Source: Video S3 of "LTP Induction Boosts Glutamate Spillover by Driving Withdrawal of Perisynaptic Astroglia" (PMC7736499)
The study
The authors image thin astrocyte processes around excitatory synapses in rodent hippocampal slices and in mouse barrel cortex, and test whether and how these processes, and the spread of released glutamate, are affected by inducing long-term potentiation (LTP).

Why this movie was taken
It is a complementary slice test using a single identified axon. In an acute hippocampal slice (probably mouse), area CA1 astrocytes express soluble tdTomato (magenta; local brightness relative to the soma estimates the tissue volume fraction filled by astrocyte processes). One CA3 pyramidal cell is filled with the dye OGB-1 and its axon is traced into CA1 (green). LTP is induced by pairing spikes in this cell with depolarization of a CA1 pyramidal cell. Single optical section, two-photon. Circles 1-4: test regions near the active axon; 5: astrocyte soma; 6: example control region. Printed clock runs from -17.5 to 40.0 min, about 2.5 min per frame; zero is presumably the pairing. Scale not given.

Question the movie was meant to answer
Does the astrocyte signal near the active axon change over time around the pairing, and how does it compare with the control region?

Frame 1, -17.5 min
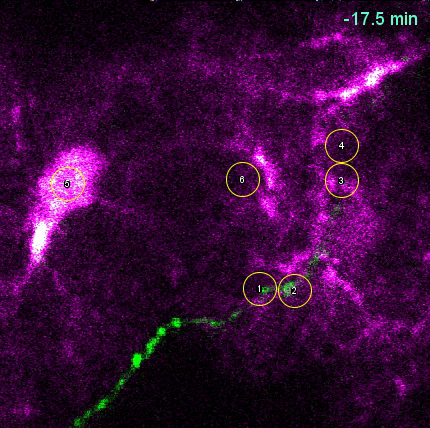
This is a Schaffer collateral pathway at baseline: a CA3 pyramidal axon crosses CA1 neuropil within or beside the territory of tdTomato-filled astrocytes. The OGB-1-filled axon carries bead-like varicosities, probably presynaptic boutons, where spikes would release glutamate onto CA1 spines. It fades through regions 1 and 2 and toward region 3, probably as it leaves the optical section, so contacts near 3 and 4 are harder to assign.

The astrocyte has a bright soma (region 5) tapering into a thick process. Other stout branches cross the neuropil, and between them lies a diffuse haze, the signature of leaflets too thin to resolve. tdTomato fills the cytosol, so haze brightness relative to the soma reports how much tissue volume these leaflets occupy. In hippocampus generally, such leaflets carry transporters that clear glutamate and limit its spread to neighbouring synapses.

Pairing CA3 spikes with CA1 depolarization, still 17.5 min away, will test whether potentiation changes that coverage near the active axon but not in control region 6. The haze is already uneven: sparse in 4 and 6, denser in 3, and very weak around much of the beaded axon, where the astrocytes may be unlabelled. Each region therefore needs its own baseline, and one frame cannot show stability.

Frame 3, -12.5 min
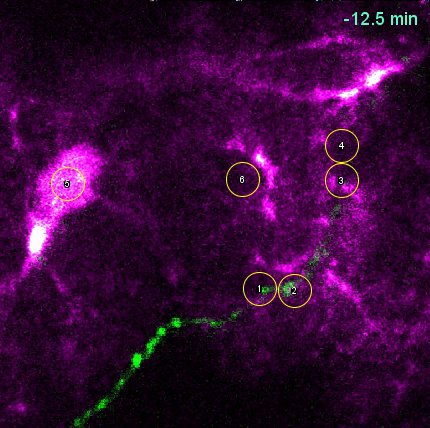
Before pairing, the CA1 astrocytes keep their overall architecture, but the tdTomato volume signal already wanders around the axon. The soma (5) and stout branches persist, while the haze beside the axon between regions 2 and 3 thins and the signal bordering 4 weakens. Region 3 keeps its brighter patch and control region 6 stays sparse.

Elsewhere, the branch beside 6 looks crisper with a side process more visible at its upper end, and a long branch above 4 stands out more. Gains and losses scattered across the territory, with the soma's outline and thick process shifting too, probably reflect a slightly different depth of the optical section. Real leaflet remodelling is possible, since astrocyte processes elsewhere move within minutes, but potentiation cannot explain it yet.

A post-pairing change near the axon must therefore exceed this drift and differ from 6. The axon's varicosities look identical throughout, perhaps as a reused reference image, so they cannot demonstrate bouton stability.

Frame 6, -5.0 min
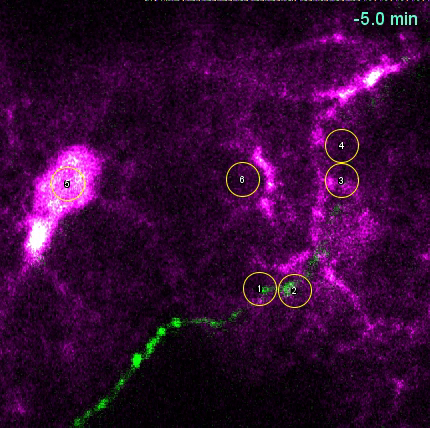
Before pairing, the optical section is probably sampling a slightly different depth of the same CA1 astrocytes, rather than catching a new branch growing. A process beside regions 3 and 4 resolves from scattered patches into a nearly continuous strand, linking the thick upper branch with the branches near region 2. It strengthens along its length over a few minutes instead of advancing from a tip, and several patches were already in place at -12.5 min. Meanwhile the upper branch's long side extension fades, as do the side process near 6 and the tapering end of the soma's stout process. Such reciprocal changes across the territory fit slow depth drift or tissue settling, though local remodelling could contribute.

Region 3 keeps its tdTomato patches, while 4 and 6 stay sparse. The strand skirts 3 and 4, so a small shift could move a thick branch into either circle and mimic leaflet gain. Normalizing to the soma would not remove that error.

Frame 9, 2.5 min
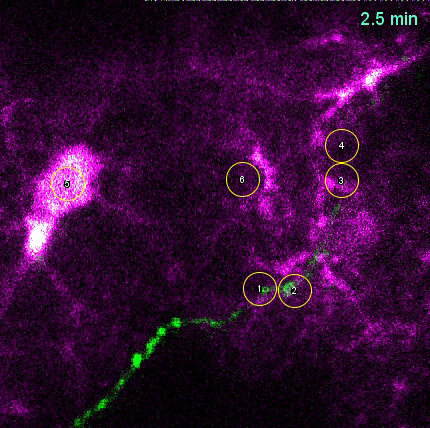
Pairing took place at 0 min. CA3 glutamate release coinciding with CA1 depolarization should have relieved the NMDA receptors' magnesium block and let calcium into the active spines. In hippocampus generally, that starts potentiation within minutes. Nothing here reports the synaptic response, so successful LTP is assumed.

At 2.5 min the astrocytes show no clear withdrawal or growth specific to this axon. Region 3 keeps its tdTomato patch, 4 and 6 stay sparse, and 1 and 2 show no distinct step. If pairing alters leaflets, the change is still too small or too early to separate from drift, since any signal from synapse to astrocyte would still have to reshape its actin or volume.

The strand skirting 3 and 4 broke into patches at 0 min while the upper branch's side extension reappeared, and both largely reversed by 2.5 min. This seesaw strengthens the depth-drift reading. The branch beside 6 also dims at its lower end, so changes are not confined to the active axon.

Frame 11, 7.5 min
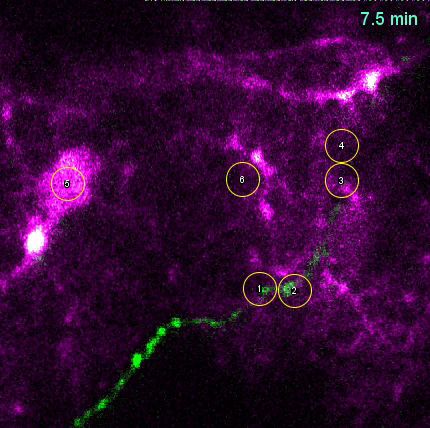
Seven and a half minutes after pairing, astrocyte tdTomato is lower close to the active axon, but the cells change elsewhere too, so this is not yet evidence of synapse-driven withdrawal. Region 3 has lost about a fifth of its pre-pairing signal and keeps only a patch toward its lower edge. Region 1 is down by about a tenth, but so are 4, control region 6 and the neuropil generally, perhaps through bleaching or slow drift. The strand skirting 3 and 4 fades beside 3 by 5.0 min and is nearly gone along its length by 7.5 min, and the process above region 2 weakens.

Over the same minutes the upper branch regains its long side extension, the branch beside 6 splits into segments as its side process reappears, and the soma looks narrower and dimmer. This is the pattern seen before pairing, so drift in depth remains the likeliest main cause. Much of the soma is at the display ceiling, so leaflet volume cannot be normalized to it here.

Leaflet retraction through actin remodelling or volume loss could be superimposed on that drift; a loss that persists once the section swings back would favour it.

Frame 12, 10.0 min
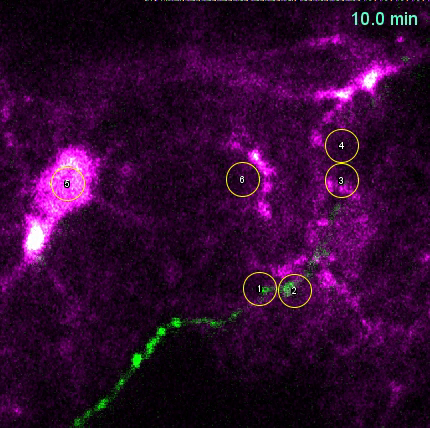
The astrocyte processes near the active axon have not been lost: much of the tdTomato signal that had faded by 7.5 min is back, which weakens the case for synapse-driven withdrawal there. The strand descending from the thick upper branch reappears as patches bordering region 4, region 3 regains signal along its lower and left edges, and the process above region 2 brightens.

The rest of the territory again moves in step. The soma broadens and brightens, while the upper branch's long side extension and the tapering end of the soma's stout process fade. A shift of the optical section back toward its earlier depth explains this combination better than branches regrowing within 2.5 min.

Region 1 does not join the recovery. It stays 13% below its pre-pairing level, or 18% if the slow sideways drift of the tissue is followed, whereas 4, control region 6 and the neuropil are about a tenth below theirs. That small excess is what local leaflet loss would look like, but it is close to baseline noise. The strand is still broken between its upper patches and region 3, through real loss or an incomplete return in depth.

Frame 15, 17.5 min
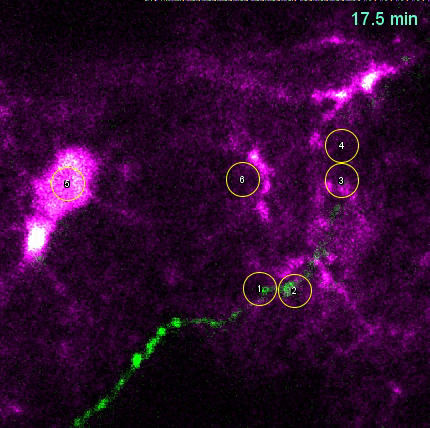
By 17.5 min after pairing, the astrocyte signal in region 1 beside the active axon has settled lower, while control region 6 has not followed. Region 1 falls through 12.5 and 15.0 min to about a fifth below its pre-pairing level, or a quarter if the sideways drift of the tissue is followed; 6 is only 5-9% down and the neuropil about 13%. Leaflet withdrawal near this axon is a possible cause.

Region 3 is less secure: its fixed circle has lost about a fifth, but following the tissue reduces this to under a tenth, because its bright patch is sliding toward the edge. Region 4 declines about as much as the neuropil. Meanwhile the strand beside 3 and 4 fills in through 15.0 min and weakens again by 17.5, with the haze between 2 and 3, so depth drift continues. Region 1 does not follow that rise and fall.

A real effect could be diluted. In CA1 generally, one CA3 axon makes only a few contacts with a given pyramidal cell, so most synapses within a circle probably belong to unpaired connections. A loss of a fifth or more would then need retraction well beyond a few potentiated spines.

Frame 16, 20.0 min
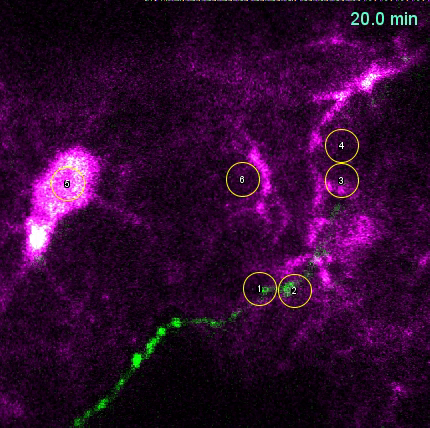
The astrocyte's main branches near the active axon are intact 20 min after pairing. The strand beside regions 3 and 4 is nearly continuous again from the thick upper branch down toward region 2, much as at -5.0 min. Its return along the whole length within 2.5 min, rather than from a growing tip, again fits depth drift. So does the rest of the territory: fine curved branchlets emerge below the branch beside 6, a thin process from the soma becomes clearer, and the branch running away from region 2 loses its far end.

With the strand back, the section is probably nearer its pre-pairing depth, making this a fairer comparison for leaflets. Region 1 is about a fifth to a quarter below its level at -5.0 min, against about a tenth for the neuropil and 6-9% for control region 6. Region 3's fixed circle is down 14%, but most of this goes when the tissue is followed sideways, and the haze just below it is brighter than at -5.0 min. The axon's surroundings therefore show no uniform withdrawal; a local leaflet loss around 1 is the best candidate. Intact branches do not exclude retraction of the unresolved leaflets.

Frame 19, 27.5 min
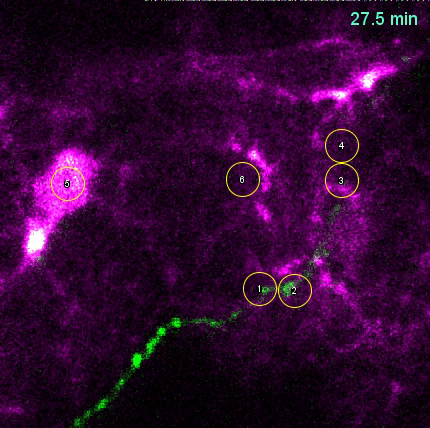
The astrocyte territory around the axon returns to much the same configuration as at 7.5 min, so this second loss of tdTomato again looks mainly like depth drift. The strand beside 3 and 4 largely holds at 22.5 min, thins below 4 by 25.0 and is reduced to faint patches by 27.5. Meanwhile the upper branch's long side extension returns, the side process near 6 reappears, the branch leaving region 2 regains its far end, and the soma dims. Depth drift would exchange structures this way; selective withdrawal from one axon would not.

The haze between regions 2 and 3 fades progressively from 20.0 min, but it has tracked the strand before, so this is probably the same drift. Region 1 behaves differently: it is lowest at 22.5 min and rises slightly as the strand disappears, yet remains 17% below its pre-pairing level, or about a quarter when the tissue is followed. Region 4 rises to within a tenth of baseline, like 6 and the neuropil. Region 3 keeps its lower-edge signal at a reduced level. The persistent deficit near the axon is thus clearest in region 1.

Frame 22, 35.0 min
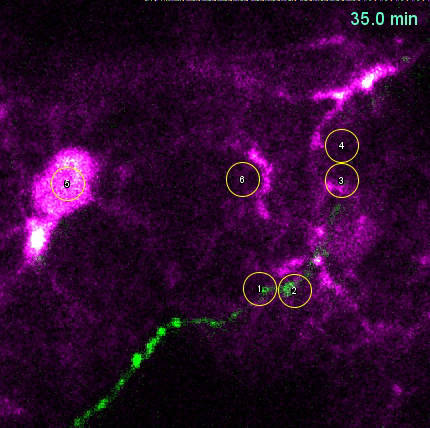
The astrocytes again keep their main branches beside the active axon 35 min after pairing, so the loss of the strand at 27.5 min was not lasting withdrawal along its whole length. Its upper part, from the thick branch to the edge of 4, is back as a continuous process, and a patch beside the axon between 2 and 3 brightens. The soma broadens as the upper branch's side extension, which was strong at 32.5 min, and the side process near 6 fade, so a shift in depth remains the simplest cause.

The haze between 2 and 3 did not keep fading, so that dip was probably not progressive retraction. The strand's stretch beside 3 stays faint although its upper end is sharp, through local leaflet loss or a tilted section.

Region 1 remains 18-24% below its pre-pairing level, but control region 6 and the neuropil are now about 16% down as well. The general dimming has therefore caught up, leaving only a small excess near the axon. Region 4 matches the neuropil, and region 3 exceeds it only in its fixed circle. This slow, shared decline could be bleaching, drift or widespread volume change.

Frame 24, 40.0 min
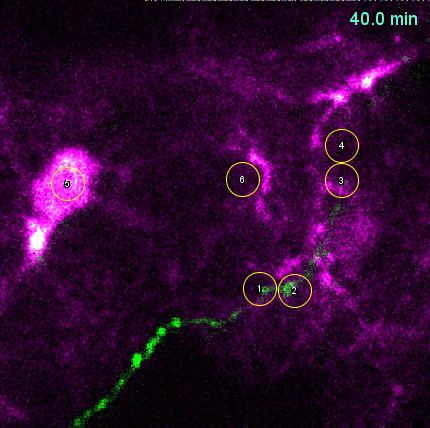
At 40 min after pairing, the astrocytes keep their main branches along the active axon, but their tdTomato signal is lower than before pairing both near the axon and away from it. Region 1 is down 21-29% and region 3 14-24%, the smaller loss in 3 and the larger in 1 coming from following the tissue's sideways drift. Region 4 is down about a fifth, like the neuropil generally, and control region 6 13-17%. Region 1 therefore ends below the general decline, while 3 and 4 do not do so reliably.

The stretch of strand beside region 3 partly returns as faint patches, which weakens the case for complete local loss there. The haze between 2 and 3 dips at 37.5 min and recovers. The bright junction on the axon and the process above 2 weaken, so visible structures still vary.

The lasting loss around region 1 is compatible with leaflet retraction or volume loss, which would let glutamate spread further, yet it is one small patch near one axon. Separating it from bleaching and drift needs unsaturated soma-normalized traces, several axons and unpaired controls; stable branches alone do not rule it out.

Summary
CA3 boutons release glutamate onto CA1 spines. In hippocampus generally, thin astrocyte leaflets near such synapses take up glutamate and limit its spread. Cytosolic tdTomato reports leaflet volume as unresolved haze between visible branches.

From -17.5 to -5.0 min, before pairing, the soma and main branches persist while the haze and thin processes vary. At 2.5 min there is no axon-specific step. The strand beside 3 and 4 nearly vanishes by 7.5 min, partly returns at 10.0, is nearly continuous at 20.0, fades by 27.5 and partly returns by 40.0. The soma and distant branches change alongside it, so depth drift is the likeliest main cause.

Beneath these swings runs a slow decline. From 12.5 to 40.0 min the neuropil averages about 14% below its pre-pairing level, and region 1 falls further, mostly between 5 and 15 min. The tissue also slides sideways by up to about a quarter of a circle's radius. Large branches clearly stay. No synaptic response is shown, so potentiation is assumed.

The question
Yes, the astrocyte signal near the axon declines after pairing, but only part of that can be separated from the control. Averaged over 12.5-40.0 min, fixed circles lose about 21% in region 1, 20% in 3, 16% in 4 and 11% in 2, against 11% in control region 6. This direction fits leaflet withdrawal.

Two checks limit it. Following the tissue's sideways drift leaves about 28% loss in region 1, but only about 10% in 3, 17% in 2 and 16% in 4, with 13% in 6. Many arbitrary neuropil spots lose as much as 3 or 4; very few lose as much as region 1 once drift is followed. Region 1 is thus the one candidate for a selective loss, and it does not follow the strand's depth swings. Bleaching, slow drift or chance at one patch remain possible. Leaflet volume is normally estimated against an unsaturated soma (PMC7105492); this one is partly clipped in the movie. Traces from several axons and unpaired slices are needed.

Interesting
1. The bright core of the astrocyte's stout process is about a fifth shorter at 20.0 min than at -5.0, without becoming thinner, although the strand and soma suggest a similar depth. The neck behind it is narrowest at 7.5 min. Local volume redistribution is possible; tilt or drift is likelier (low confidence). Repeated z-stacks, with and without pairing, would separate them.

2. The branch beside 6 is beaded throughout, with a gap between segments already present before pairing. The gap is deepest at 27.5 min, when the strand is lost, and shallower afterwards. A winding branch crossing the section explains this better than reversible swelling (moderate confidence). Volume imaging, with an osmotic challenge as a positive control for swelling, would test it.

3. Labelled astrocyte coverage is uneven along one axon: the beaded stretch before region 1 crosses nearly dark tissue, while haze is dense between 2 and 3. That pattern is clear, but unlabelled astrocytes may explain it (moderate confidence). If real, boutons of one axon could differ in glutamate clearance. Labelling all astrocytes, then imaging glutamate at individual boutons and reconstructing them by electron microscopy, would test this.

